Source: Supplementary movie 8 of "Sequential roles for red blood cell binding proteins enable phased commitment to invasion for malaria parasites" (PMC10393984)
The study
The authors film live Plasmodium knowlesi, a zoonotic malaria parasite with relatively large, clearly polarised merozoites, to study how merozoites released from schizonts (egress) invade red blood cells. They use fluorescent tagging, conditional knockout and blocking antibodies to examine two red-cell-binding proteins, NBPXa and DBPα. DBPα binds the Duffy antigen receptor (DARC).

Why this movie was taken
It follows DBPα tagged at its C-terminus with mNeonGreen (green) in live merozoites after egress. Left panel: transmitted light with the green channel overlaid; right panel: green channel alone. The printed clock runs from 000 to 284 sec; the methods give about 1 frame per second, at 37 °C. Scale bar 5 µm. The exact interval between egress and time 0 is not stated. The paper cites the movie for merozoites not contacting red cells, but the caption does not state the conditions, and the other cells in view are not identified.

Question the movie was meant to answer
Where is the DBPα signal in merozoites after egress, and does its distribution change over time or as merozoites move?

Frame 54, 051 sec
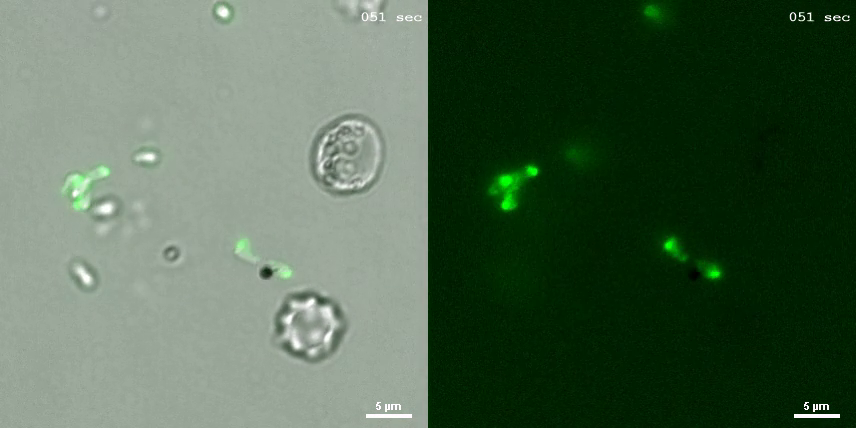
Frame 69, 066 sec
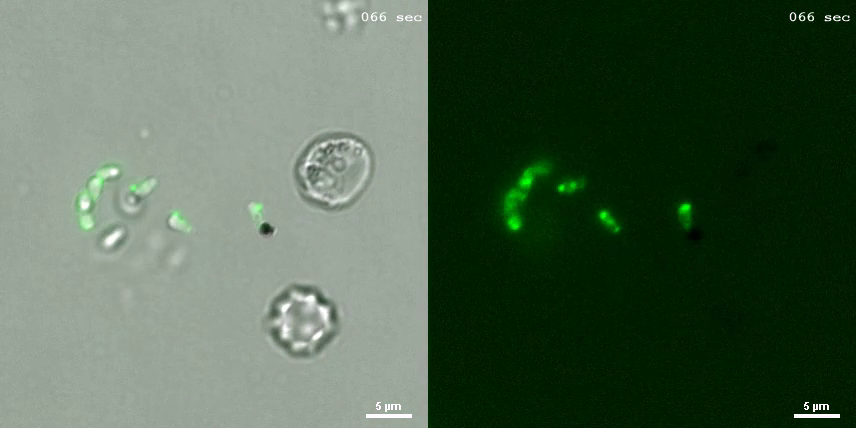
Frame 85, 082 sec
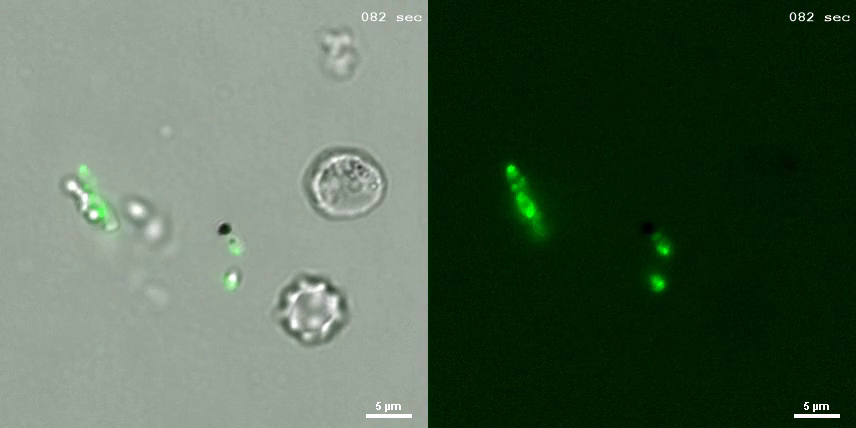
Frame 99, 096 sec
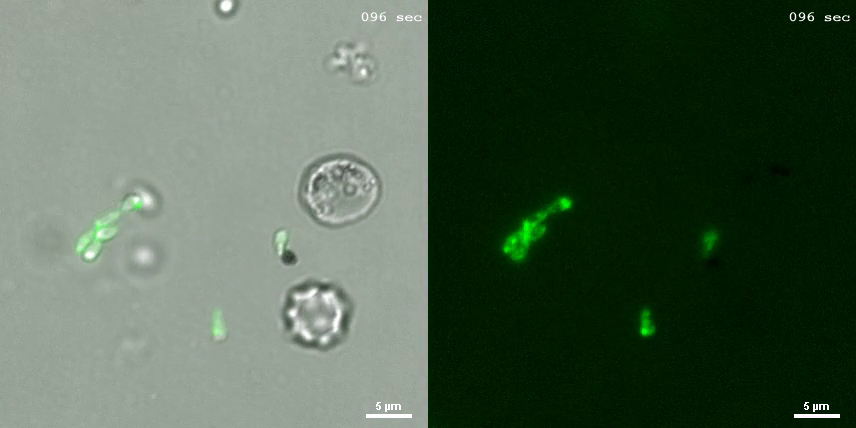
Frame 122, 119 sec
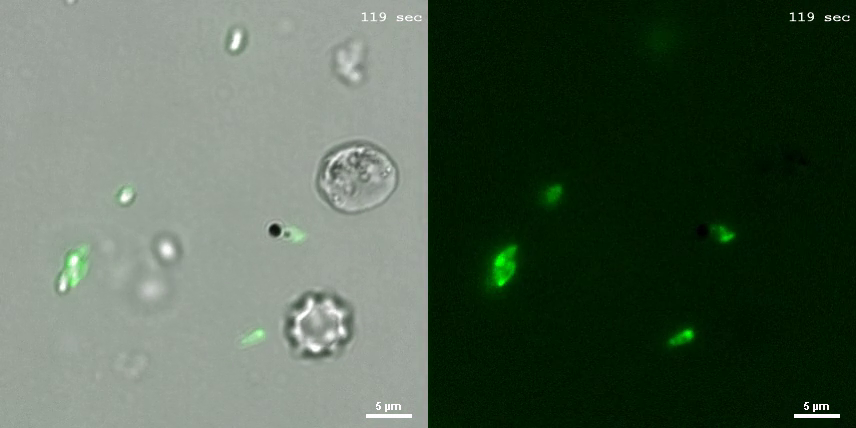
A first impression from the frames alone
DBPα spreads from one leading pole into several puncta with no visible red-cell contact. Frames: this merozoite has one dominant DBPα spot at its leading end early on. From about 189 s it carries several puncta of more similar strength. My earlier measurements put the brightest spot region at 39% of cell signal at 47-67 s, 36% at 127-157 s, 30% at 157-187 s and 27-28% later. Established: malaria merozoites can secrete micronemes around egress without a red cell. Inference: slow secretion and spreading or rearward transport over the surface would use up apical ligand before a target is met. Redistribution of internal micronemes is an alternative. The quantified trend rests on one cell here.

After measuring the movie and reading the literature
Malaria invasion protein spreads before touching red cells
In one free malaria merozoite, a red-cell-binding protein (DBPα) becomes less concentrated at the front end over four minutes without visible contact with another cell, as the source paper already reports and measures.

A malaria merozoite must put its red-cell-binding proteins on its surface to invade. The question was whether one free merozoite in movie 8 loses its dominant apical spot of DBPα without meeting a red cell, and whether that is news.

What cannot be tested comes first. The movie has no surface label, inhibitor, fixed apical marker, bleaching control or depth, so it cannot show secretion, surface location or rearward transport. No second DBPα movie without contact was available.

For the one merozoite named, the observation holds. In 209 in-plane frames the brightest-spot share falls from 0.39 to 0.25-0.29, and the brightest peak goes from 1.86 to about 1.2 times the next. With sharpness and shape accounted for, the share falls 0.025 per minute (CI 0.014 to 0.038). Early frames are clipped, which hides part of the fall. In unclipped frames alone the result is borderline: one bootstrap excludes zero, a coarser one does not. The cell never visibly touches the crenated cell from frame 54 on; the smallest estimated gap is about 8 pixels.

Several measurements went against a broader reading. Of ten tracks, two show a clear decline, one a clear rise and seven are unresolved. The target's apical signal halves, but its body does not brighten and total signal drops by a third. In movie 7 the companion ligand NBPXa looks more even by eye, but its measured share dips and partly recovers.

The likeliest explanation, about 80%, is gradual release of micronemal DBPα after egress, independent of receptor contact, onto an asymmetric pattern seen as patches as the cell turns. That weight rests mainly on the source paper. It states that DBPα secretion occurs without red-cell contact and cites this movie; it describes the girth band, basal tip and side stripe; and Fig. 6 plots the ratio falling towards one by 240 s, with 8 schizonts without red cells and 11 with. Supplementary legends read add no secretion time course. Receptor-independent movement to the surface was earlier known for EBA175 in P. falciparum.

The first reader's added idea, that ligand is used up before a target is met, remains unsupported. The tag is on the tail, so it cannot report the binding domain; shedding is shown only for NBPXa.

One side observation: the text says DBPα secretion is slower without red cells, while the plotted curve without red cells lies lower. I could not check the source data. Overall this is real in one cell and already published.

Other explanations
1. Internal movement of unsecreted micronemes: about 8%. For: no surface label; a reviewer raised this for NBPXa and compatible antibody conditions were not found. Against: reported girth band and stripe.

2. Focus, tilt, clipping or unequal bleaching as the main cause: about 10%. For: share follows sharpness (rho 0.37 in target; 0.86-0.94 in tracks 5, 8 and 17), total signal falls 34%, unclipped-only interval is borderline, track 14 rises. Against: trend persists with sharpness and aspect as covariates, and clipping works against it. Uniform bleaching cannot change a share; selective apical loss or bleaching is not excluded.

3. Active rearward transport as the main driver: not separated, and may coexist with secretion. For: bright end leads; paper's chiral stripe. Against: no inhibitor, and I followed no punctum moving rearward.

4. Identity swap with the pigment-bearing merozoite near frames 85-90: about 2%. Against: the followed cell has no dark body before or after.

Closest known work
PMC10393984 (opened; source paper): same ligand, movie, time course and no-contact claim, measured per schizont. What is left as new: nothing established; only the untested suggestion of a cost in apical ligand.

PMC2816683 (opened): P. falciparum EBA175 and AMA1 move to the merozoite surface on low external K+ and raised Ca2+, before receptor engagement. Same principle; differs in species and in using flow cytometry and IFA, not live pattern over time.

PMC13212327 (opened; 2026 review): microneme secretion becomes constitutive once started; P. knowlesi corkscrew gliding. No DBPα time course in passages read.

PMC4270784 (not opened; search abstract only): low K+/cAMP control of microneme secretion.

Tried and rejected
- First tracking pass: disc too small and early link unsafe; replaced.
- General decline across merozoites in this movie: rejected; clear in 2 of 10 tracks, opposite in 1 of 10.
- Clipping as sole cause: unlikely, since it works against the trend; but unclipped-only evidence is borderline.
- Focus as sole cause: unlikely for the target, not excluded for tracks 5, 8, 17.
- Cluster brightness as a bleaching control: not usable, varies with focus and membership.
- Share measure to compare DBPα with NBPXa: too noisy.
- Searches for an earlier chiral or helical merozoite adhesin pattern found none; the authors already claim it as novel.

